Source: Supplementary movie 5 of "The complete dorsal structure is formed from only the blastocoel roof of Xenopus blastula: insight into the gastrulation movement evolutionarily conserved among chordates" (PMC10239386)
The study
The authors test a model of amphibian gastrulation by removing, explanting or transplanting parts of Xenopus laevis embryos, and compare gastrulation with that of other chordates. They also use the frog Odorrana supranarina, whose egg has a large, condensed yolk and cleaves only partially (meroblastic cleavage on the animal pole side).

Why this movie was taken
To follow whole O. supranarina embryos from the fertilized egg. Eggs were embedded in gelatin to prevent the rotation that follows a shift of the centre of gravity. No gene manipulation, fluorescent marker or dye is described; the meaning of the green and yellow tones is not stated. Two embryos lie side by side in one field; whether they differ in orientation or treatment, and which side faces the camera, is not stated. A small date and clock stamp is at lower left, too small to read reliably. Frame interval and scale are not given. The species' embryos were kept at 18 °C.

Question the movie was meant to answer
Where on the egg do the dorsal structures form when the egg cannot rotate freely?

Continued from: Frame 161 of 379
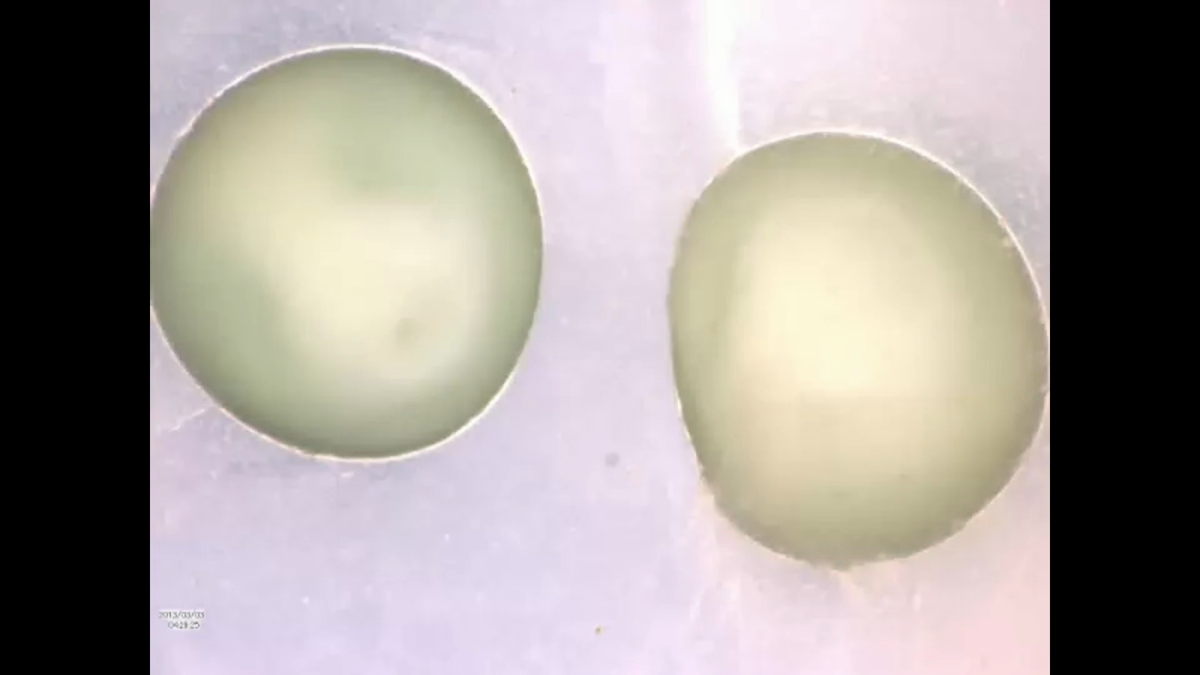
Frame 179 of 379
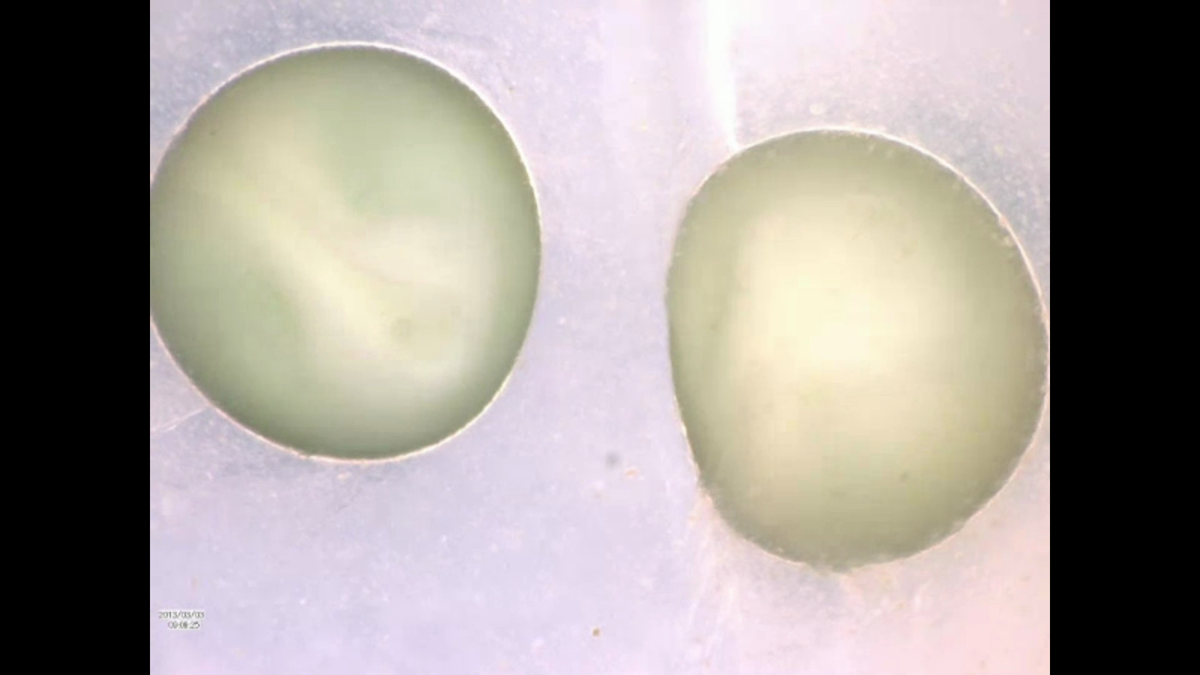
The left embryo is probably folding its neural plate, the first clear dorsal structure in the movie. Over four hours forty minutes by the clock, the broad pale field narrows as its two flanks draw closer, and in the second half faint lines appear along it that converge on a straight midline band. The field remains wide and rounded at one end and tapers toward the rim where the yolk disc was last seen. This fits neural folds rising on either side of a plate, with the head at the wide end and the trunk running back toward the closed blastopore. In Xenopus, convergent extension narrows the posterior plate first [PMC9340557], but cell intercalation is not visible here.

The small patch within the wide end keeps its place relative to the gelatin, so it is probably a mark on the envelope and not an opening in the embryo.

Since yolk once filled much of this face, the neural plate is probably forming over the originally vegetal side, provided the embryo did not turn earlier. The right embryo shows no such folds, so its dorsal side may be hidden or its development slower.

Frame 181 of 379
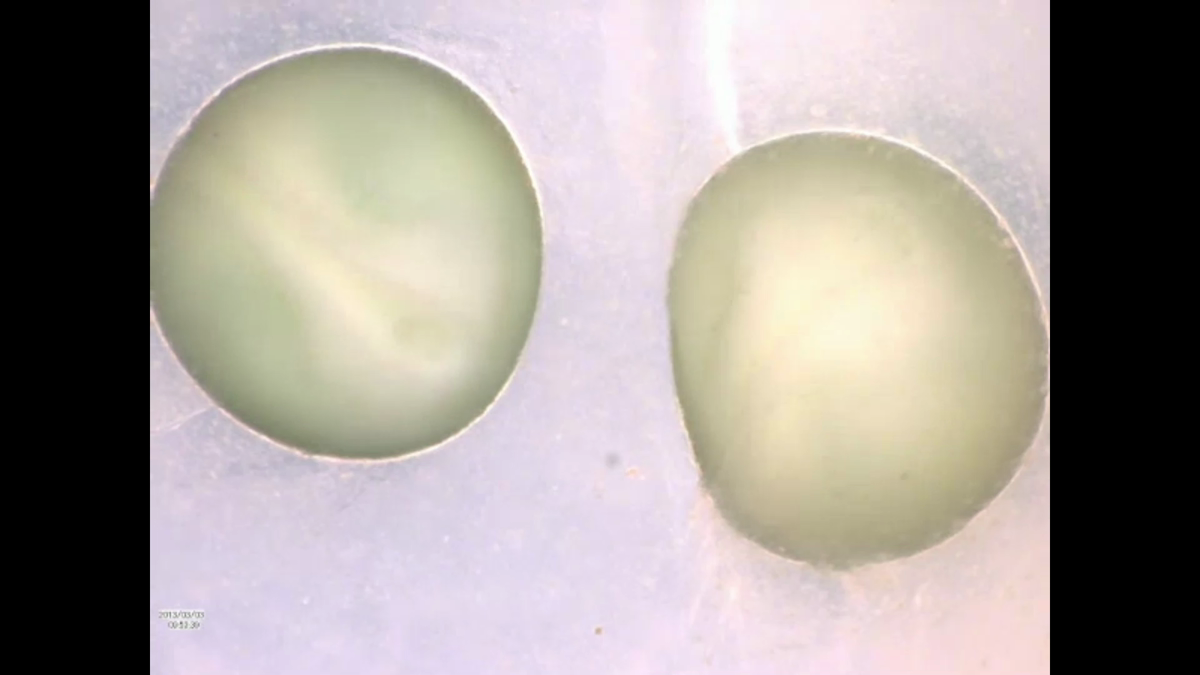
The left embryo's neural folds are probably closing toward the midline. Over what the clock suggests is about three quarters of an hour, the pale midline band becomes slimmer and more continuous toward the rim where the yolk left view, a faint line flanking it lengthens, and the darker flank on the other side presses closer. Paired lines meeting along a straight midline fit folds rolling up a neural groove better than a static yolk crease.

At the wide end the two lines stay apart and enclose a darker, oval hollow that stretches away from the trunk. This is probably the still open head end of the neural groove. It overlaps the small mark on the envelope, so the mark seems to broaden and shift although it has hardly moved. In Xenopus, apical constriction helps bend the plate, but cell shapes are not resolved here.

The right embryo shows only its persistent shaded flank, with no folds, so its dorsal side remains unassigned.

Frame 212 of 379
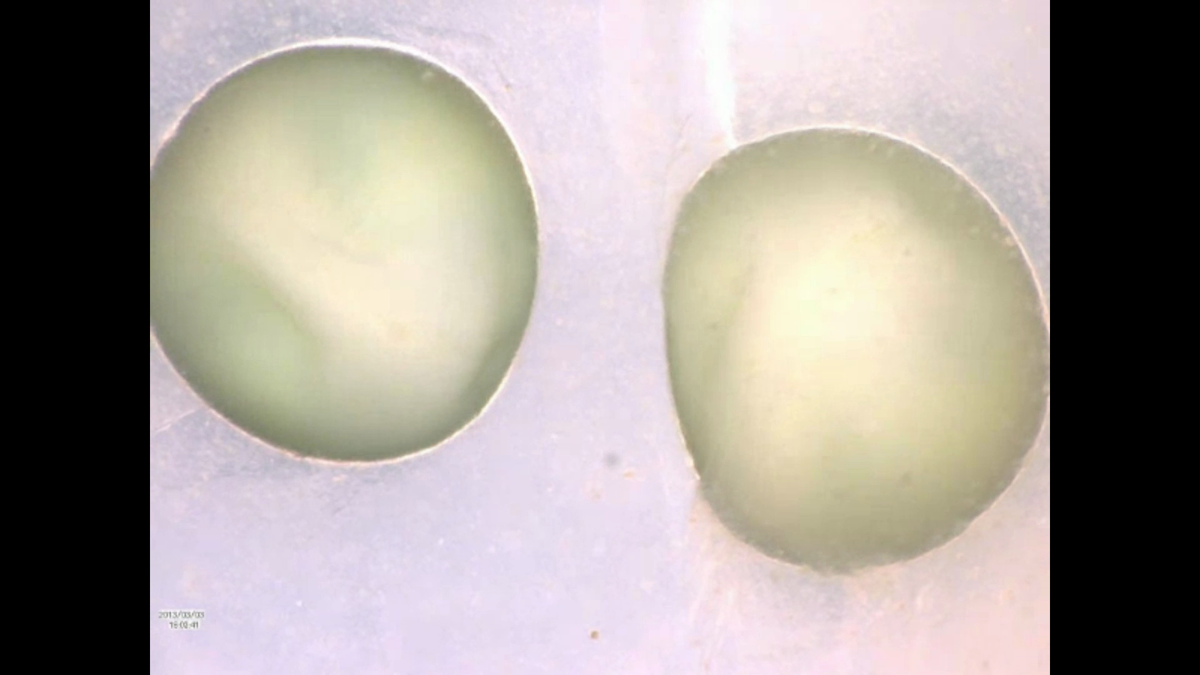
The left embryo probably closes its neural tube. The hollow at the wide, head end of the midline narrows to a dark, sharp slit within the first two hours, draws in further over the next hour and a half, then seals abruptly a little under four hours into this step; only faint streaks remain by the end, about eight hours on by the clock. The trunk midline, running toward the rim where the yolk left view, thins to a fine seam and fades over the same period. A midline that is already a seam in the trunk while a spindle stays open in front, then shuts, fits neural folds meeting last at the head. A late blastopore slit is less likely, because the last yolk disappeared at the opposite end of this axis.

Once shut, the narrow band gives way to a broader pale area, as expected when surface ectoderm covers a neural tube. The darker flank beside it gains a sharper edge and another appears at the rim, so the body wall and yolk are still being reshaped.

The right embryo briefly shows a faint oblique streak on its pale face as the left slit is vanishing, and its shaded flank becomes better defined. The streak could be the same closure seen obliquely, but no paired folds are clear there.

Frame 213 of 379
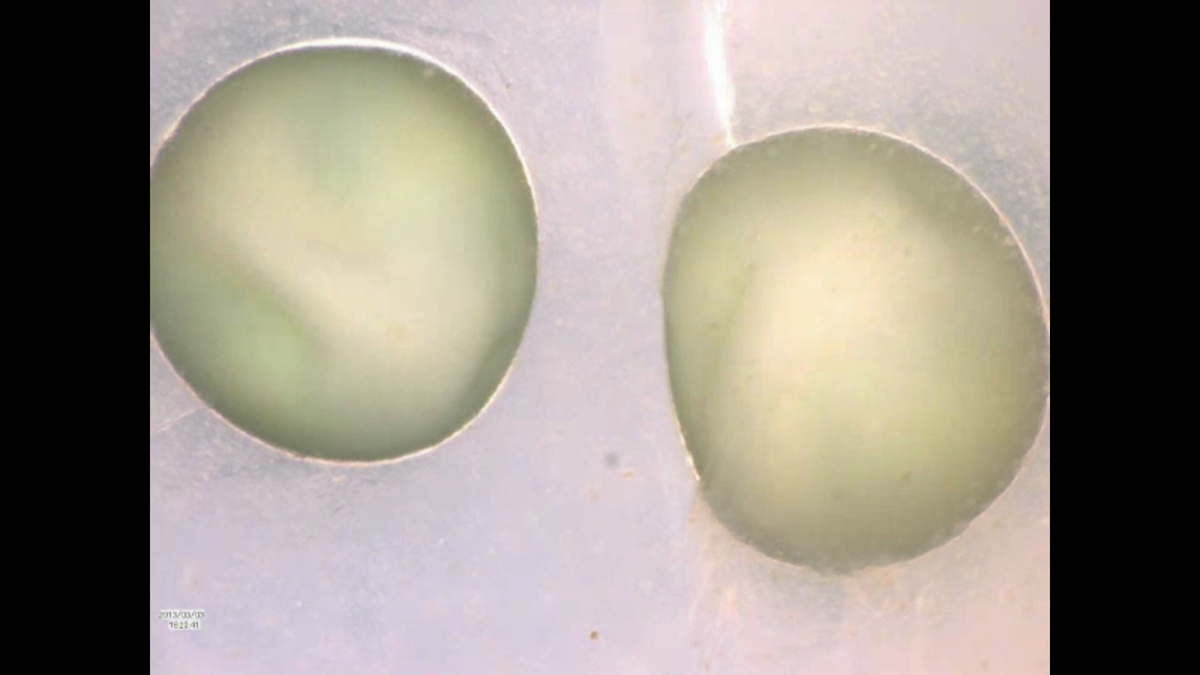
Neither embryo took a clear developmental step over the twenty minutes that the clock shows. The left embryo's darker flanks keep their edges beside the broad pale dorsal area, and the right embryo's shaded flank still meets its pale face along the same line. The duller pale areas follow a dimming of the whole field, so they do not show yolk being covered or pigment spreading.

The last faint streaks where the left embryo's midline slit had been are barely discernible, and the slit does not reopen. That is what a sealed neural tube under continuous ectoderm should look like, although the weaker light also lowers contrast.

Both outlines hold their places, giving no sign that the embryos are shifting in the gelatin. In other frogs, the closed neural tube next separates from the surface while somites and notochord lengthen beneath it; none of these is resolved here.

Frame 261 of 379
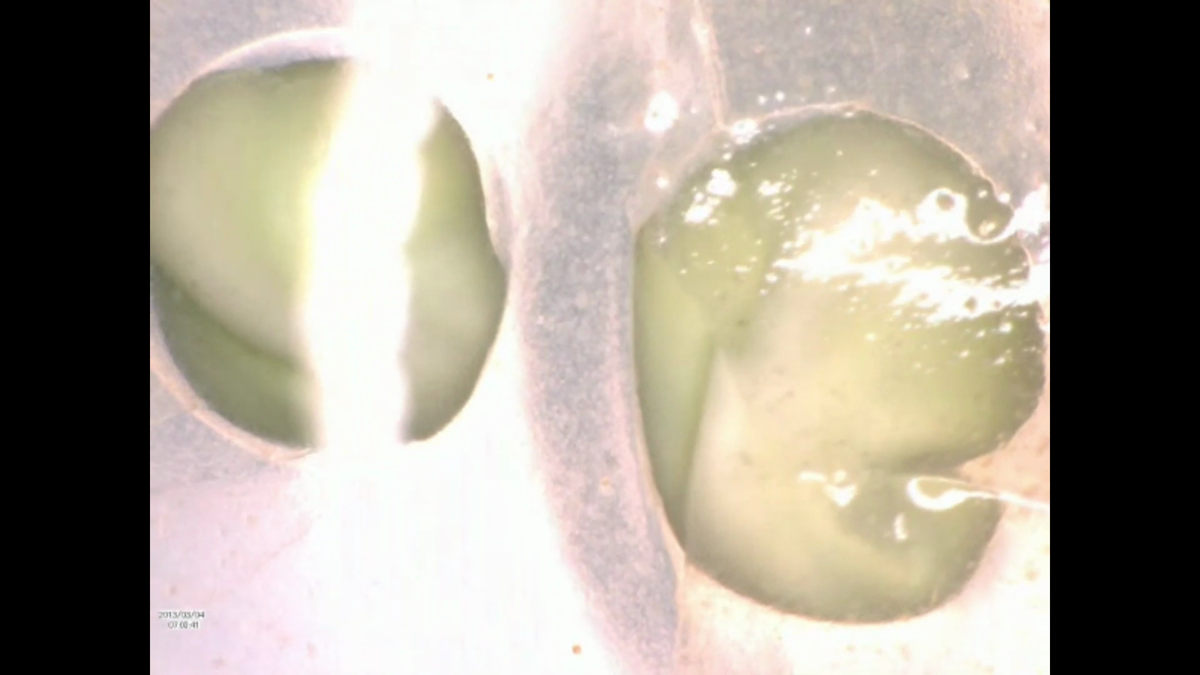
Both embryos are probably shaping a body axis that stands out from the yolk. Over about twelve and a half hours by the clock, the left embryo's pale dorsal tissue narrows into a curved band while yolk bulges on one side of it and the dark territory on the other becomes a crease-bounded strip. The right embryo's shaded flank gains a straight, sharp edge against the paler tissue. Both edges start sharpening before the glare reaches them, so they are not purely optical, although the change in the overlying fluid or gelatin later exaggerates them. In the left embryo the band follows the line of the closed midline seam, so it is probably neural tube with the notochord and somites beneath; in the right embryo a body-axis fold is likely but no midline has been clear.

Both bodies also become more angular and draw away from the surrounding pale rim. Morphogenesis may contribute, but drying gelatin or water loss could do the same. The right embryo's new notch appears with the glare and is probably optical or mechanical rather than a blastopore.

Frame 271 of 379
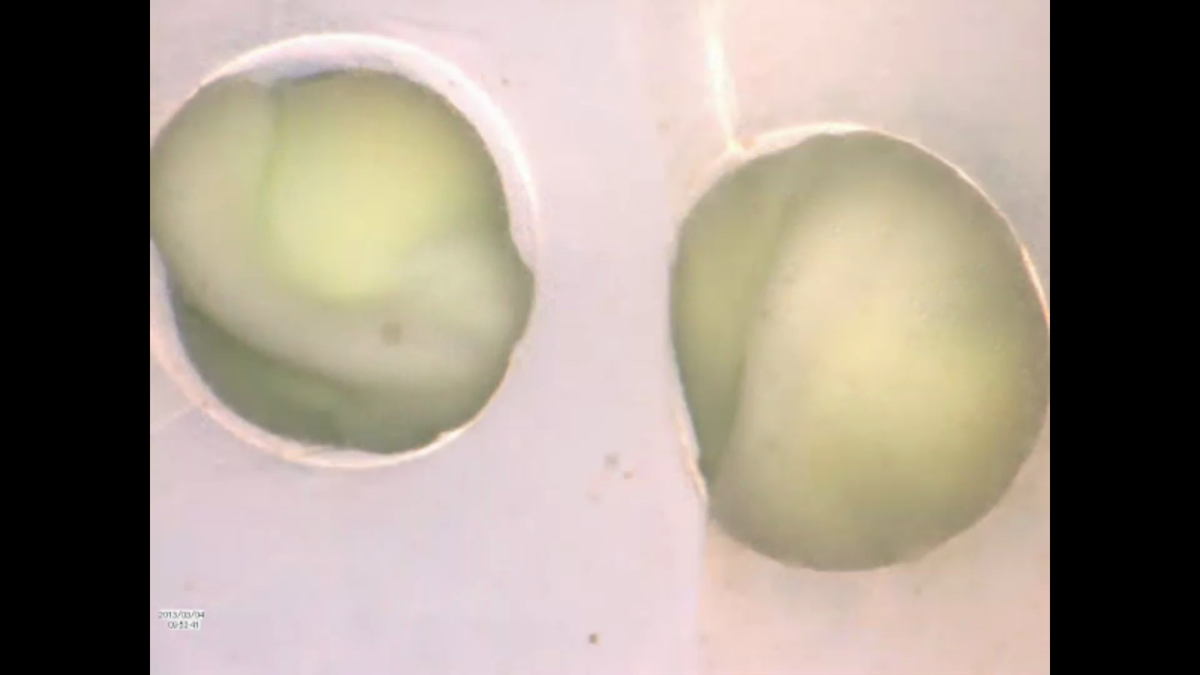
The left embryo's body axis now stands out as a thick band bent around its yolk. With the glare gone, the band curves around a rounded, yellowish mass that is probably yolk seen through thin belly wall, and the creased dark territory lies along the band's outer side. The band keeps the course of the earlier midline seam: one end lies where the neural groove was widest, the other where the last yolk left view. These are probably head and tail, though no eye, gill or somite is visible.

Most of this relief is uncovered, not newly built, over these nearly three hours: the visible parts hold steady, and the abrupt clearing probably reflects a fluid or mount change. The small dark spot over the band is the same mark that has kept its place relative to the gelatin, so it probably lies on the envelope.

The right embryo's notch vanishes, supporting an optical or mechanical cause, while its crease persists and is therefore a real tissue boundary. The left embryo's angular outline inside its round envelope also persists, so glare does not explain it, though shrinkage could.

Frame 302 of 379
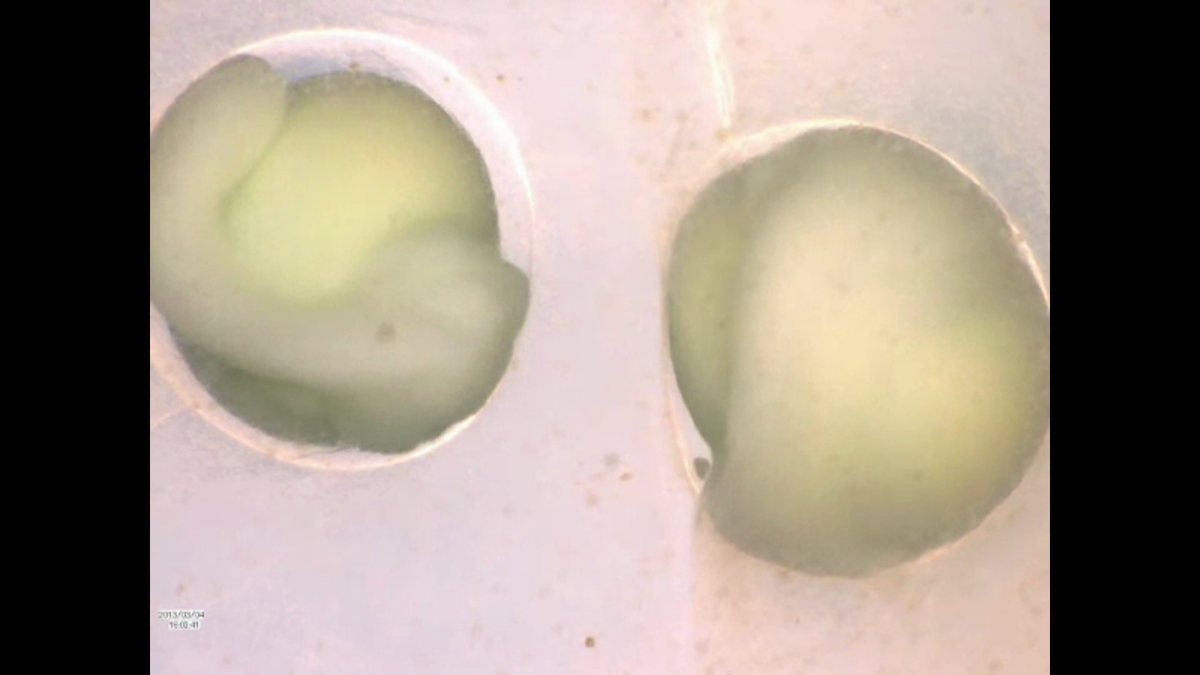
The left embryo is probably shaping a tailbud-stage body around its yolk. Over about eight hours by the clock, the blunt end of its axis at the rim gradually rounds into a lobe that rises free of the yolk, with a deepening cleft beneath. This is the end where the yolk left view, so it is probably the tail bud, which in frogs grows out near the closed blastopore. The opposite end, where the neural groove was widest, bulges and gains a sharper shoulder and is probably the head, though no eye, gill or somite confirms it. In other frogs, notochord and somites lengthen the axis while the ends lift off the yolk; similar growth would explain this steady change better than drying, which should not make one end protrude.

The right embryo's thick pale tissue bulges as its yolky flank narrows and their crease deepens into a notch, supporting a similar body fold seen from another angle. A dark fragment beside the notch may be shed cells or debris.

Dorsal structures lie along these thick bands, but earlier turning could still shift them from their original egg position.

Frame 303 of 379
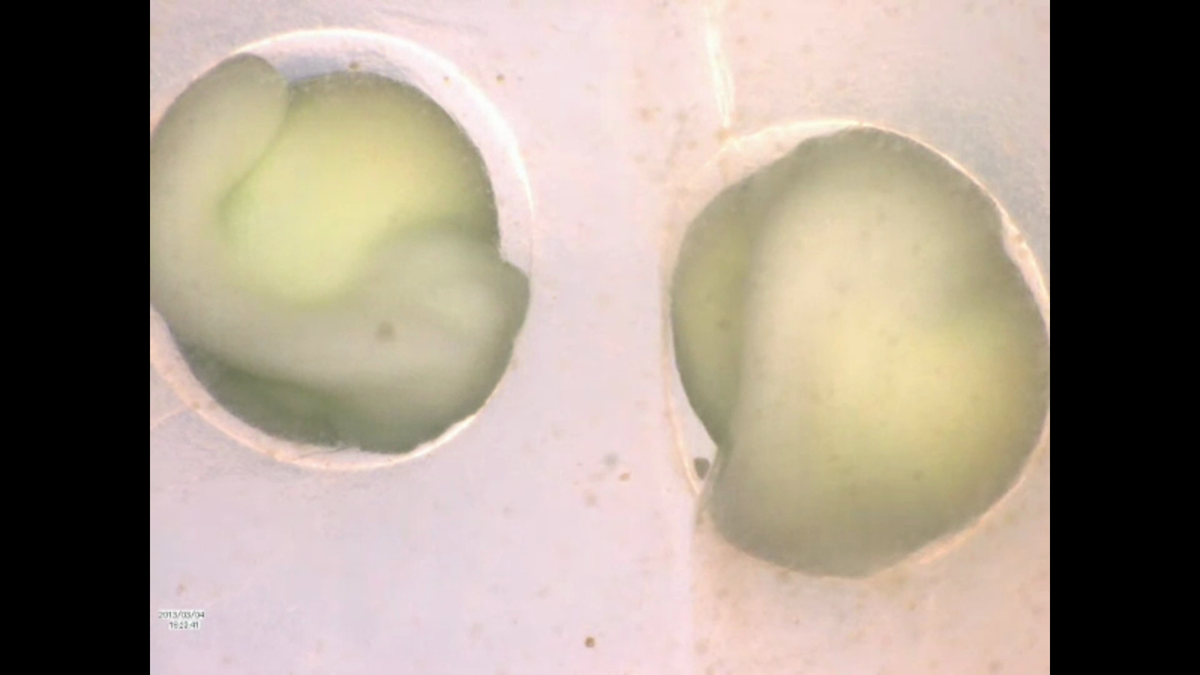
The right embryo has probably flexed or shifted inside its envelope. In about twenty minutes by the clock, its flank opposite the crease pulls inward, leaving a shallow dent and a gap, its shoulder beside the yolky flank draws in, and the crease shifts slightly. Growth and convergent extension reshaped both bodies over hours, so a step this quick fits an early muscle contraction, or a sudden release of tissue pressed against the envelope, better. In other frogs, somite muscle begins twitching at tailbud stages, but no somites are visible here and one frame cannot show whether the bend relaxes. Leakage from the embryo could also dent it; gelatin drying across the dish is less likely, because the left embryo holds its shape.

Specks over the right embryo stay put while its outline moves, so many probably lie in the envelope or gelatin, which weakens my earlier use of them as evidence against turning.

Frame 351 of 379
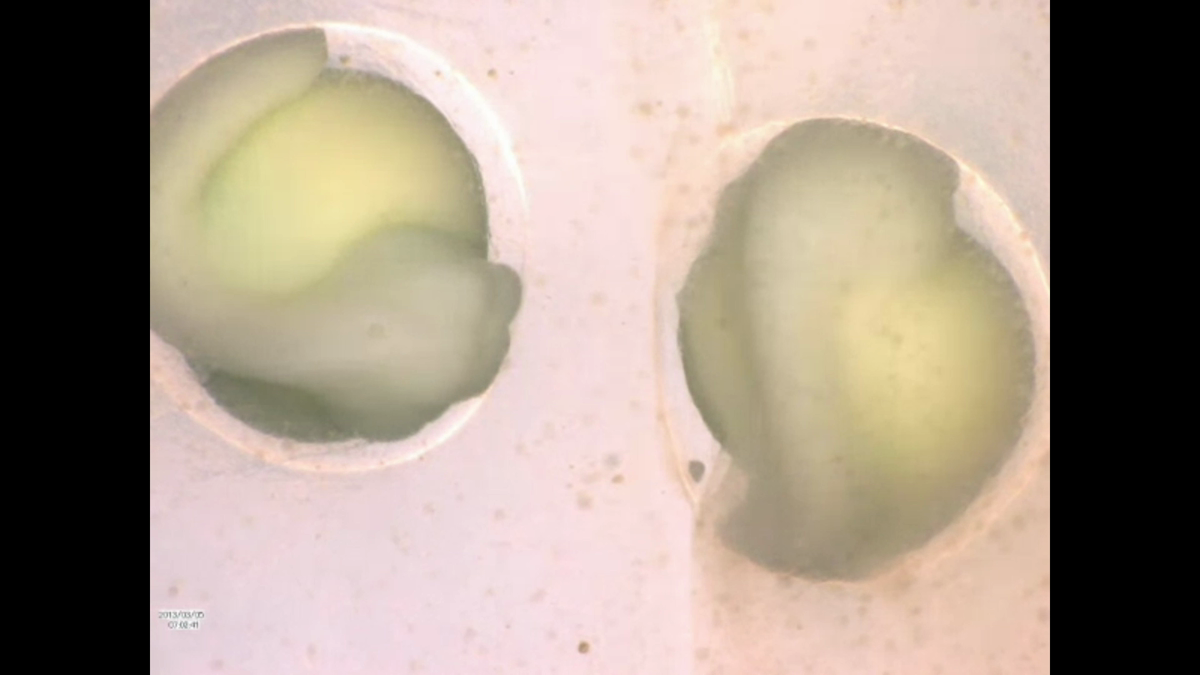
Both embryos are elongating their body axes and lifting the ends off the yolk, as frogs do at tailbud stages. Over about twelve hours forty minutes by the clock, the left embryo's free lobe lengthens steadily along the envelope, while the cleft beneath it runs further along the yolk. The broader opposite end grows a distinct knob with a second notch. The slim, lengthening end is probably the tail bud, pushed out by growing notochord, somites and neural tube; the knobbed end is probably the head, though no eye or gill is identifiable.

The right embryo's dent deepens, mostly in the first half, into a cleft between a thick end lobe and a rounder yolk mass. The axis narrows into a clearer band and its other end protrudes. Because the dent persists and grows, my muscle-twitch reading now looks wrong; body folding fits better, while general shrinkage cannot explain the outgrowths.

The axes embrace the yolk, but possible earlier turning still obscures their original egg position.

